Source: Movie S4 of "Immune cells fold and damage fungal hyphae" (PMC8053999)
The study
The authors use live imaging to examine how macrophages interact physically with the fungus Candida albicans, which can grow as round or oval yeast cells or as long filaments called hyphae. They compare several macrophage types and test the roles of the cytoskeleton and surface receptors.

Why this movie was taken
It belongs to a set of five showing different macrophage types with the same fungus. Here the macrophages are the mouse cell line RAW264.7, untreated, and the fungus is the live wild-type clinical isolate SC5314, added as yeast cells at about 3 per macrophage. It is a single greyscale transmitted-light view. No dye or fluorescent marker is used; cell wall stains were deliberately avoided because they disturb immune recognition. The movie covers about 360 min. The methods give 2 min intervals for wild-type fungus, but the number of distinct frames suggests about 1 min; this is unsure. Imaging used a ×20 objective. No clock or scale bar is seen in the frames supplied.

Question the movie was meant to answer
How do RAW264.7 macrophages and live C. albicans cells behave when they meet, and does the shape, position or growth of either change over time?

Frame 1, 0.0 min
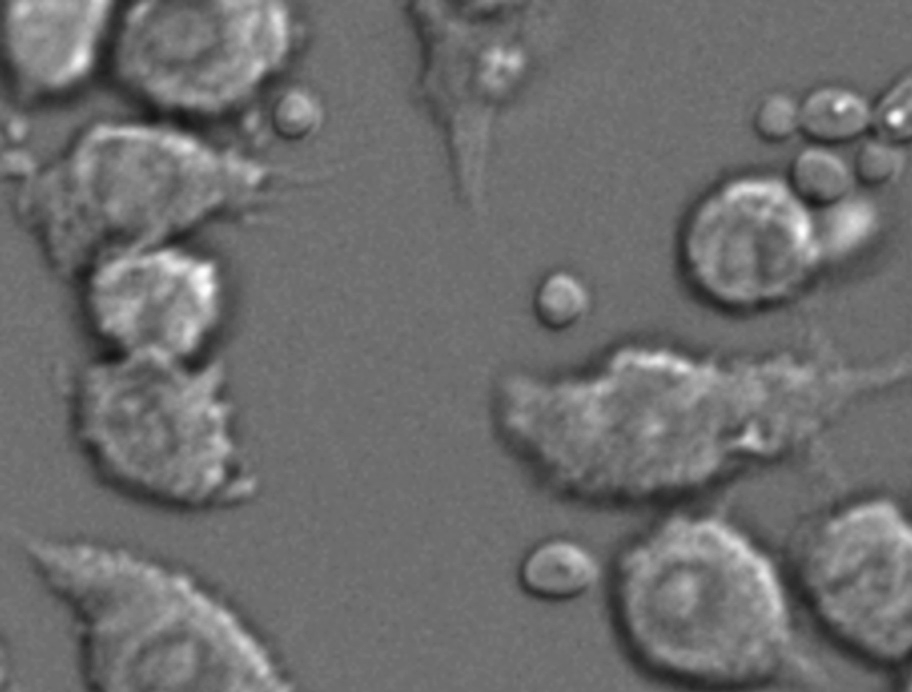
RAW264.7 macrophages and live *Candida albicans* share this dish, and the question is which of the two reshapes or outpaces the other. The macrophages crawl and engulf by assembling actin under the plasma membrane. In other work, receptors such as Dectin-1 and mannose receptors recognise β-glucan and mannan in the fungal wall, triggering a phagocytic cup that closes around a yeast and forms a phagosome. The fungus has a counter-move: warmth, serum and CO2 can switch it from budding to hyphal growth, in which wall is added at one tip and turgor drives a filament that may outgrow or pierce its host.

At this moment the fungus is still in the yeast form. Smooth, refractile round or oval cells lie singly between macrophages or in a small cluster, and no filament is visible. Some adjoining cells in the cluster may be mother-bud pairs. One rounded macrophage abuts the cluster, but without a membrane marker I cannot tell adhesion from early uptake, and no yeast is clearly inside a macrophage.

The macrophages vary from rounded to spread, and several have ruffled edges, tapering tails or thin processes, consistent with active actin and substrate adhesion. Direction of movement cannot be judged from one frame.

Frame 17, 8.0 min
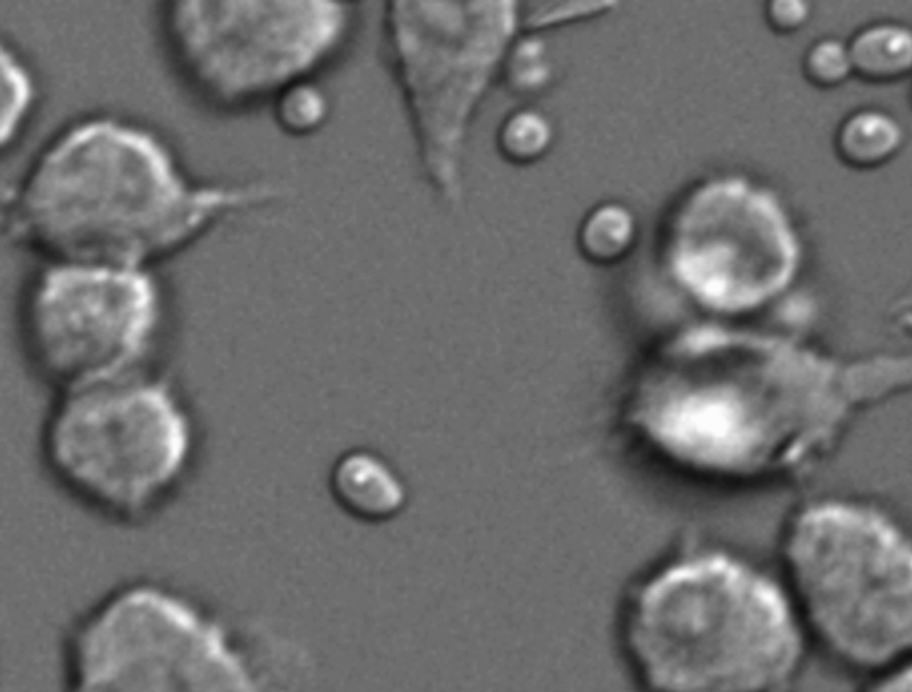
Several macrophages are pulling in their spread edges while the fungus stays in yeast form. The elongated macrophage shortens into a thicker body that keeps one trailing process. In the left-hand chain, the top cell rounds up by 5.5 min but keeps a thin process, and the lowest loses its ragged edge. Actomyosin contraction with partial loss of substrate adhesion probably drives this; fungal contact is not clearly the trigger, since the chain cells round without a visible attached yeast.

The yeasts shift between macrophages and turn without changing form, as expected of loosely attached cells carried by fluid. The rounded macrophage separates from the cluster, so the earlier contact did not lead to visible uptake of those yeasts.

By 3 min, bright, blurred bodies lie over the elongated macrophage, before it shortens. They could be cells lying above it or parts of it lifting out of focus, so I would not call them engulfed yeast. No yeast in view bears a germ tube, but from about 5 min a stiff, straight rod shows beside the tapered macrophage. It arrives too fast for growth, so it may be a hypha that moved into view or debris.

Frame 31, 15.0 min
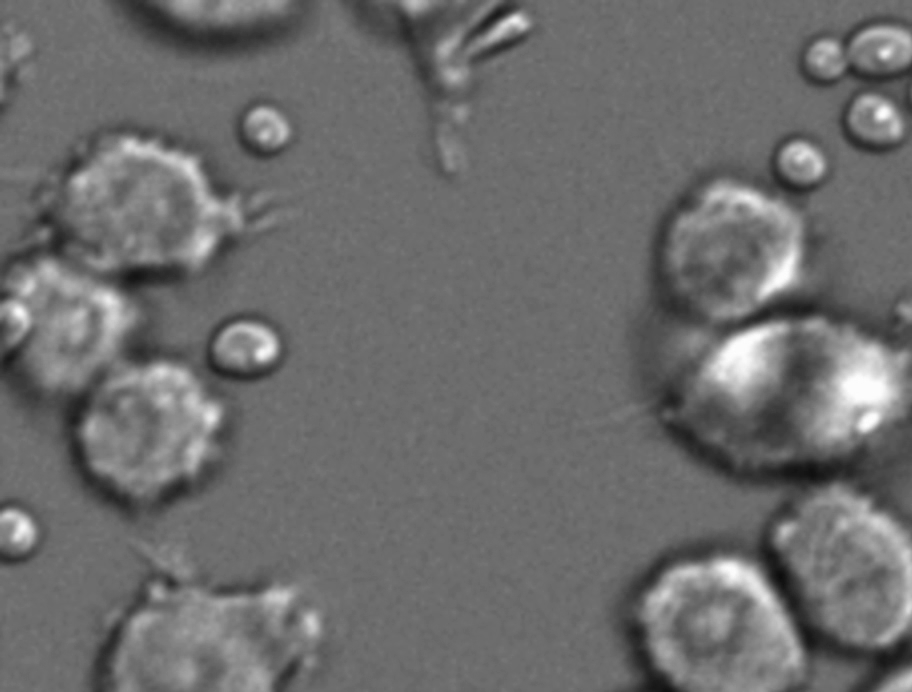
The macrophages are now probing more actively, so the earlier rounding was reversible rather than a lasting loss of adhesion. The top cell of the left-hand chain pushes out a broad protrusion by 11.5 min, then pulls it back to short spikes by 15 min. Its neighbours develop spiky margins, and the lower macrophage spreads a ragged edge. Actin polymerisation pushing the membrane out, alternating with actomyosin retraction, probably drives these cycles. The tapered macrophage draws most of its body out of view, leaving a thin tail.

Contact still does not ensure capture. A yeast beside the large upper macrophage is free again by 15 min, and an oval yeast drifts close to the chain without visible cup formation. Another yeast overlaps the chain's middle cell, but bound, internal and overlying positions cannot be separated here.

The blurred bright bodies shift within a minute or so, favouring loose cells above the focal plane over lifted parts of the macrophage. The yeasts bear no visible germ tube. The rod beside the tapered macrophage pivots as a stiff, blunt body, so a hypha or debris fits better than a soft membrane process.

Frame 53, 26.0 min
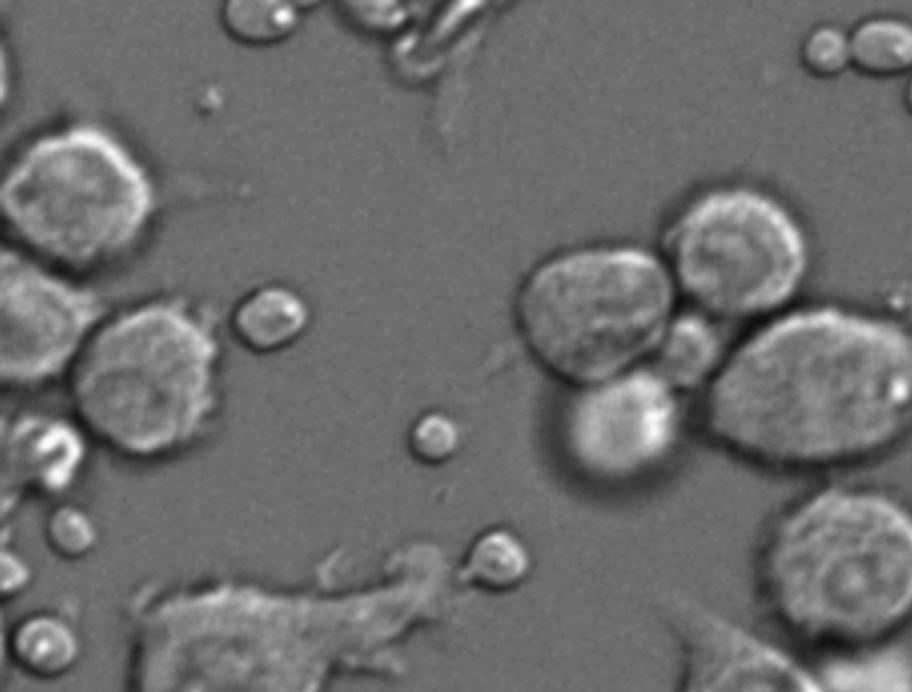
Two processes dominate here: suspended macrophages are landing, and an attached one is reaching out. The blurred bodies now settle beside the right-hand macrophages. One comes into focus as a round cell by 24 min and broadens by 26 min, probably as new adhesions let cortical actin flatten it. That confirms loose cells above the focal plane; at least one is a macrophage, while a smaller body among them remains unidentified.

The lower macrophage advances a broad, ragged protrusion from about 17 to 24 min, probably actin-driven, then nearly stalls just short of a yeast. Its extension began before that yeast appeared nearby, so chemotaxis is not established, and the yeast is not drawn in. The lowest cell of the left-hand chain elongates, then rounds again beside its oval yeast without visible uptake.

By 24–26 min the yeast facing the protrusion bears a tiny point, and another yeast shows one at 24 min. These may be early buds or germ tubes, but attached membrane or debris is also possible; only continued elongation would show hyphal growth.

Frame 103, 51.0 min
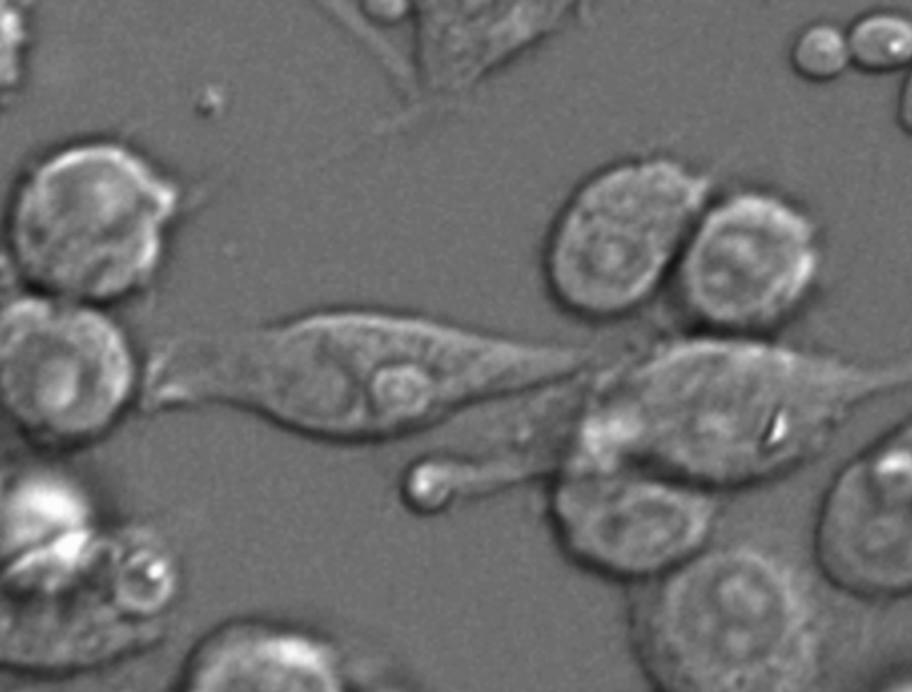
The macrophages move from probing to capture, and the yeasts they capture are already germinating. The lowest chain cell leaves its neighbours and, by 30 min, holds what is probably the neighbouring oval yeast at the end of a neck. The yeast stays there until about 47 min. From about 42 min a germ tube sticks out of its far side. The yeast body then goes in first and the tube follows, so by 50 min the yeast lies beside the nucleus, probably in a phagosome, with a parallel-sided tube about one and a half yeast diameters long trailing into the leading process. Slow receptor-guided actin wrapping, then faster inward transport, would fit. The lower-left macrophage also shows two yeast-like bodies within its outline by 38.5 min, probably engulfed.

The central yeast's projection lengthens steadily in one direction, to about one yeast diameter by 38 min, as tip growth would. A sheet from the right-hand macrophages then reaches that tip; by 51 min the yeast body remains outside while its stalk enters the sheet. This may be uptake from the tip, though macrophage membrane may cover the stalk. The lower macrophage now contacts its yeast, which also bears a projection. The upper-right yeast pair barely changes.

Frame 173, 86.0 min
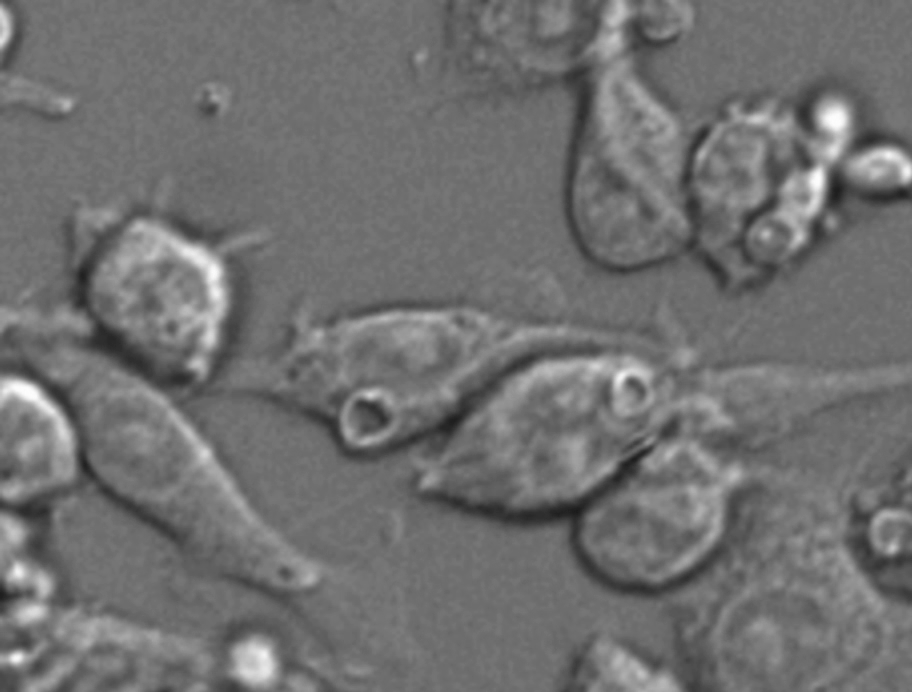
Capture now runs to completion at the central yeast. The macrophage sheet holds it at its tip through about 72 min; then the cell body surges along the sheet, and the yeast moves inward, reaching the far end of the cell by 84 min, probably in a phagosome. Actin-driven wrapping followed by contraction and inward transport would fit this slow hold and quicker intake. A blunt rod beside the yeast doubles in length from about 58 to 70 min, which favours a growing germ tube. By 74–80 min host cytoplasm covers that site as a tapering process, so the tube was probably taken in too.

The earlier phagosome also holds more than a round yeast: a narrow, parallel-sided band runs from the yeast into its host's leading process from about 57 min, probably the hypha lying inside it. In a pear-shaped macrophage below the upper edge, a straight line with two parallel sides appears by about 83 min, another likely internal hypha.

The upper-right yeasts stay free until a macrophage moves up to them between 74.5 and 80 min. By 86 min one yeast-like body appears inside it and at least one remains outside: partial uptake of a group. The middle chain macrophage spreads a broad front from about 62.5 min, then becomes a spindle, consistent with polarised migration.

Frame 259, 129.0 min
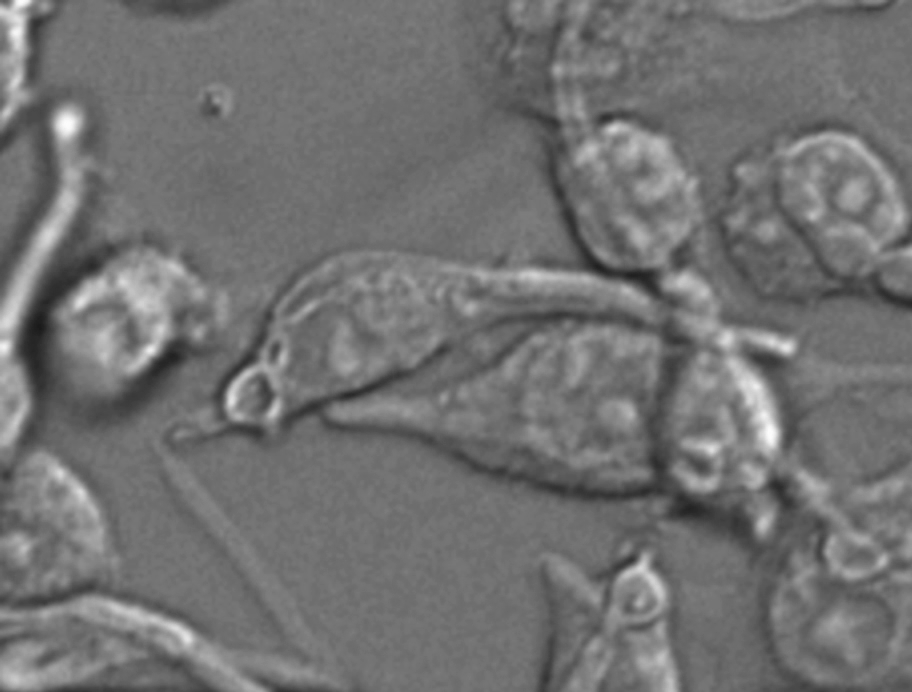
The fungus is now clearly filamentous, and hyphae lengthen inside macrophages. In the pear-shaped macrophage a straight, parallel-sided hypha crosses the cell, reaches its margin by about 95 min and projects as a blunt rod by 101–104 min, after which another macrophage spreads over it. A yeast at the lower-right macrophage bears a filament that reaches toward the central group from about 102 to 122 min. At the left edge a parallel-sided filament comes into view by 122 min, but its tip swings in and out of focus, so growth is not shown there.

The upper central macrophage is being stretched by its hypha. The yeast comes to lie at one pole by 91 min, parallel lines lengthen along the cell while it becomes slender, and by 122 min a blunt rod emerges at the far end, probably the same hypha. By 126 min yeast, a narrow pinched link and a bowed hypha lie almost in line along the cortex. By 129 min the yeast has begun to swing round that link, so the joint between yeast and hypha is starting to bend.

The middle chain macrophage migrates away between 86 and 107.5 min, leaving a thin straight strand, probably a retraction fibre. The upper-right macrophage rounds, then spreads; a yeast still protrudes from its margin.

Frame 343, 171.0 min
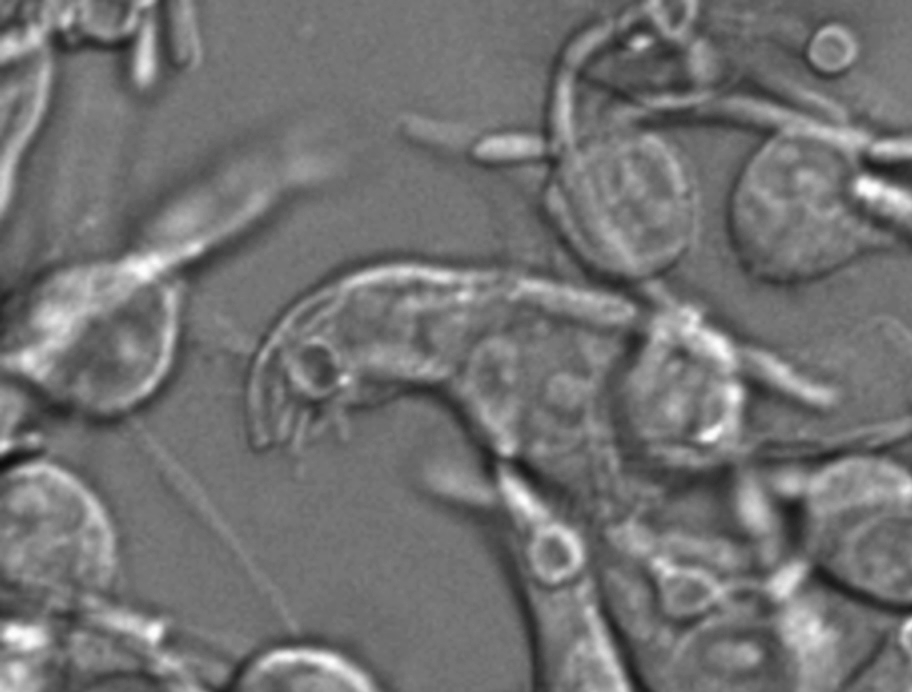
The macrophage now folds its prey, first at the joint between yeast and hypha. The yeast swings round the pinched link from nearly in line with the hypha to a right angle by about 135 min, then draws back into the host by 137 min, leaving an acute angle of about 55°. The hypha's yeast-side end is left as the blunt pole of the cell. The rounded macrophage touches that pole from about 132 min, so host contraction and its neighbour's pull could both contribute; neither force is visible. In other work, macrophages assemble actin rings around hypha-containing phagosomes, and actin structures there are linked to folding (PMC10581180).

The hypha is not stopped at once. It aligns with the emerging rod as one filament, passes its host's original outline and lengthens by roughly a quarter from 129 to 165 min. From about 161 min, as the rounded macrophage's body moves away, the pole itself curls into a hook: a second bend, in the hypha proper. A neighbouring macrophage stretches across the rod by 143–150 min and gathers into a rounded body over it by 164–171 min.

A rod beside the lower macrophage's yeast lengthens until about 136 min, though its origin is unclear. More blunt-tipped filaments project around the upper macrophages; no macrophage clearly lyses.

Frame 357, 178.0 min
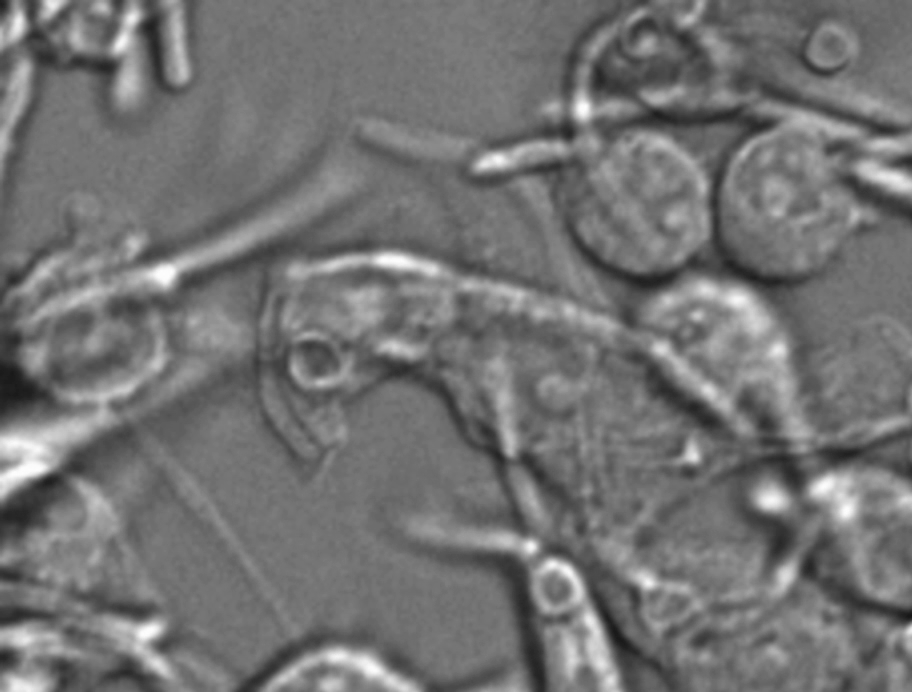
The neighbouring macrophage has let go of the crossing. It slides off the rod from about 173.5 min and ends beside it, drawing out a tail. The exposed line now runs unbroken from the host to the blunt tip, which favours one hypha over two overlapping filaments. The tip swings inward without visibly lengthening, so this is displacement, not growth. Around the yeast-bearing pole, the smooth bow sharpens into a corner by 178 min. The parallel-sided segment below it is most likely the yeast-side part of the same hypha, with the folded-back yeast beside it, so host actomyosin is probably adding a second fold to a filament already bent at its yeast joint.

Elsewhere two filaments project from the upper group. The inner one advances slowly and evenly, consistent with polarised growth; the outer one holds still, then from about 175 min slides out several times faster, so it is probably being moved. The filament beside the lower yeast also looks longer, but that host's thinning neck may simply have exposed more of it. The left-hand macrophage's straight process lengthens too quickly for hyphal growth alone; host membrane movement, or a hypha being carried along, is likelier.

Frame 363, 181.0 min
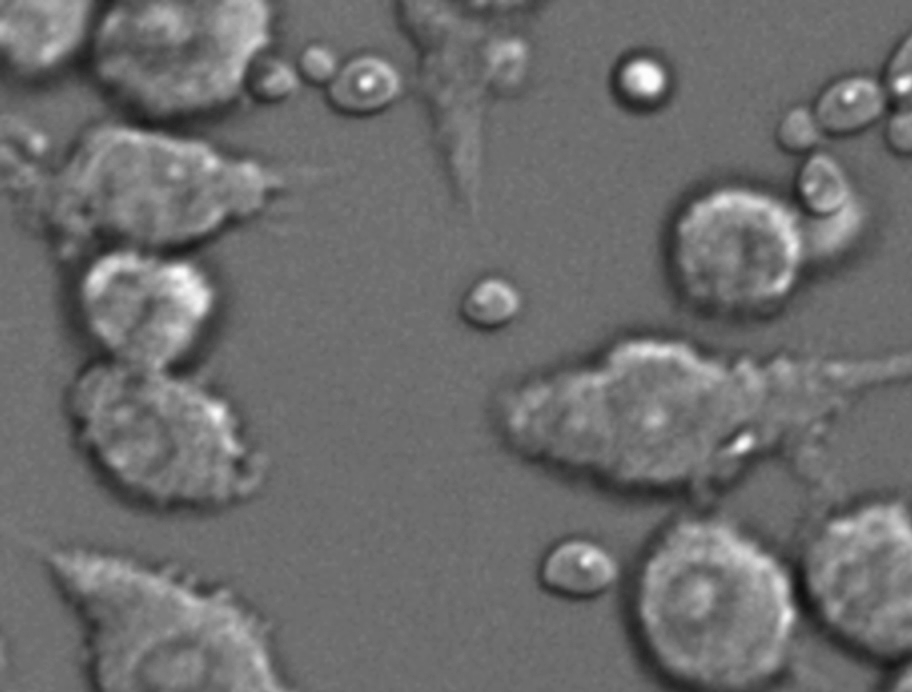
The fungus has not reverted to yeast, and the macrophages have not expelled their hyphae: the 181 min frame shows the opening scene again, with the same left-hand chain, tapered macrophage and rounded macrophage against the yeast cluster, so the movie has restarted. One pass holds 361 frames. If it spans the stated 360 min, the interval is 1 min, and my elapsed times are about half the true values; the order of events stands.

In the last frames before the restart, through 180 min, the folded hypha holds its sharp corner. The segment below keeps parallel sides and a rounded end, as expected of the yeast-side part of the hypha, with the yeast folded back beside it; whether the two are still joined cannot be seen. The neighbouring macrophage rounds, then becomes angular beside the host, so its cortex remains contractile. The left-hand macrophage smooths its ruffles and shows a clear nucleus, while hyphae still project among the cells. Capture has therefore not stopped filamentation, and these macrophages remain motile without clear lysis.

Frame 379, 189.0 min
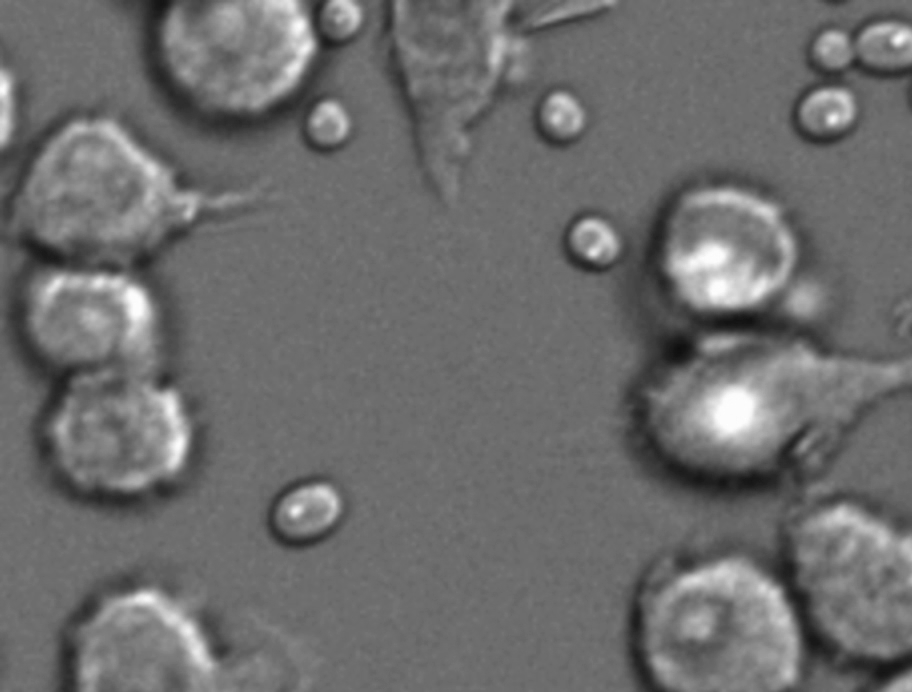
The second pass shows the same opening minutes again, so the round yeasts and loosely attached macrophages do not mean that filamentation has reversed. It does sharpen the order of events. The elongated macrophage still has its leading end extended when blurred, loose cells arrive over it at 183 min, draws that end in over the next few minutes, and is compact by 187.5 min. Their arrival could have prompted actomyosin contraction, but coincidence is equally possible.

The lower-left macrophage loses its tapered tip by 187.5 min, and by 189 min a faint thin sheet lies on its opposite side, probably a new actin-driven lamella. Large and small yeasts in the upper-right group keep their pairing as the group shifts, which supports attached mother-bud pairs.

The straight rod beside the tapered macrophage is absent at 184 min and present by 185 min. That is too fast for growth, so it may be a hypha moved into view, debris or a macrophage process.

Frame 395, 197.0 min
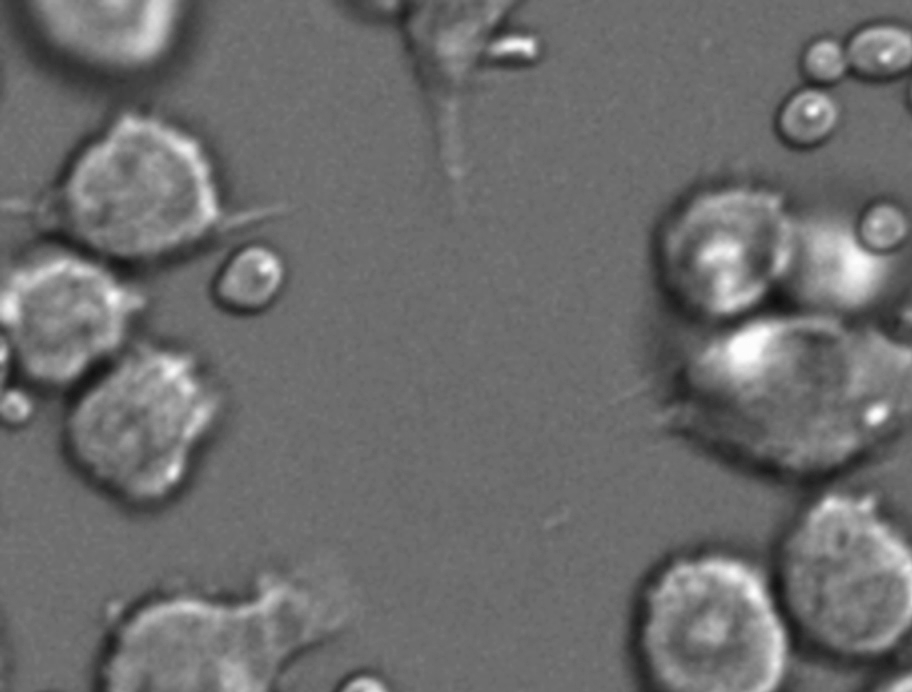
The top cell of the left-hand chain goes through a full spread-and-contract cycle, which refines my first-pass account of a single broad protrusion. It stretches into a spindle with processes at both ends by 193 min, then rounds by 195.5 min, leaving thin straight strands on both sides at 197 min, probably retraction fibres. Actin-driven extension at two poles followed by actomyosin contraction would fit, with some adhesions holding while the body pulls in.

The lower-left macrophage is slower and more directional: its faint sheet persists, then thicker cytoplasm follows into it by 195.5–197 min, supporting a true lamella that began before a yeast appears nearby.

The rod stays beside the tapered macrophage, pivoting but keeping parallel sides and a blunt end, so a stiff hypha or debris is likelier than a membrane process; its apparent shortening could be tilt or overlap. The oval yeast tumbles up to the chain without a visible cup, and the free yeasts form no visible germ tubes.

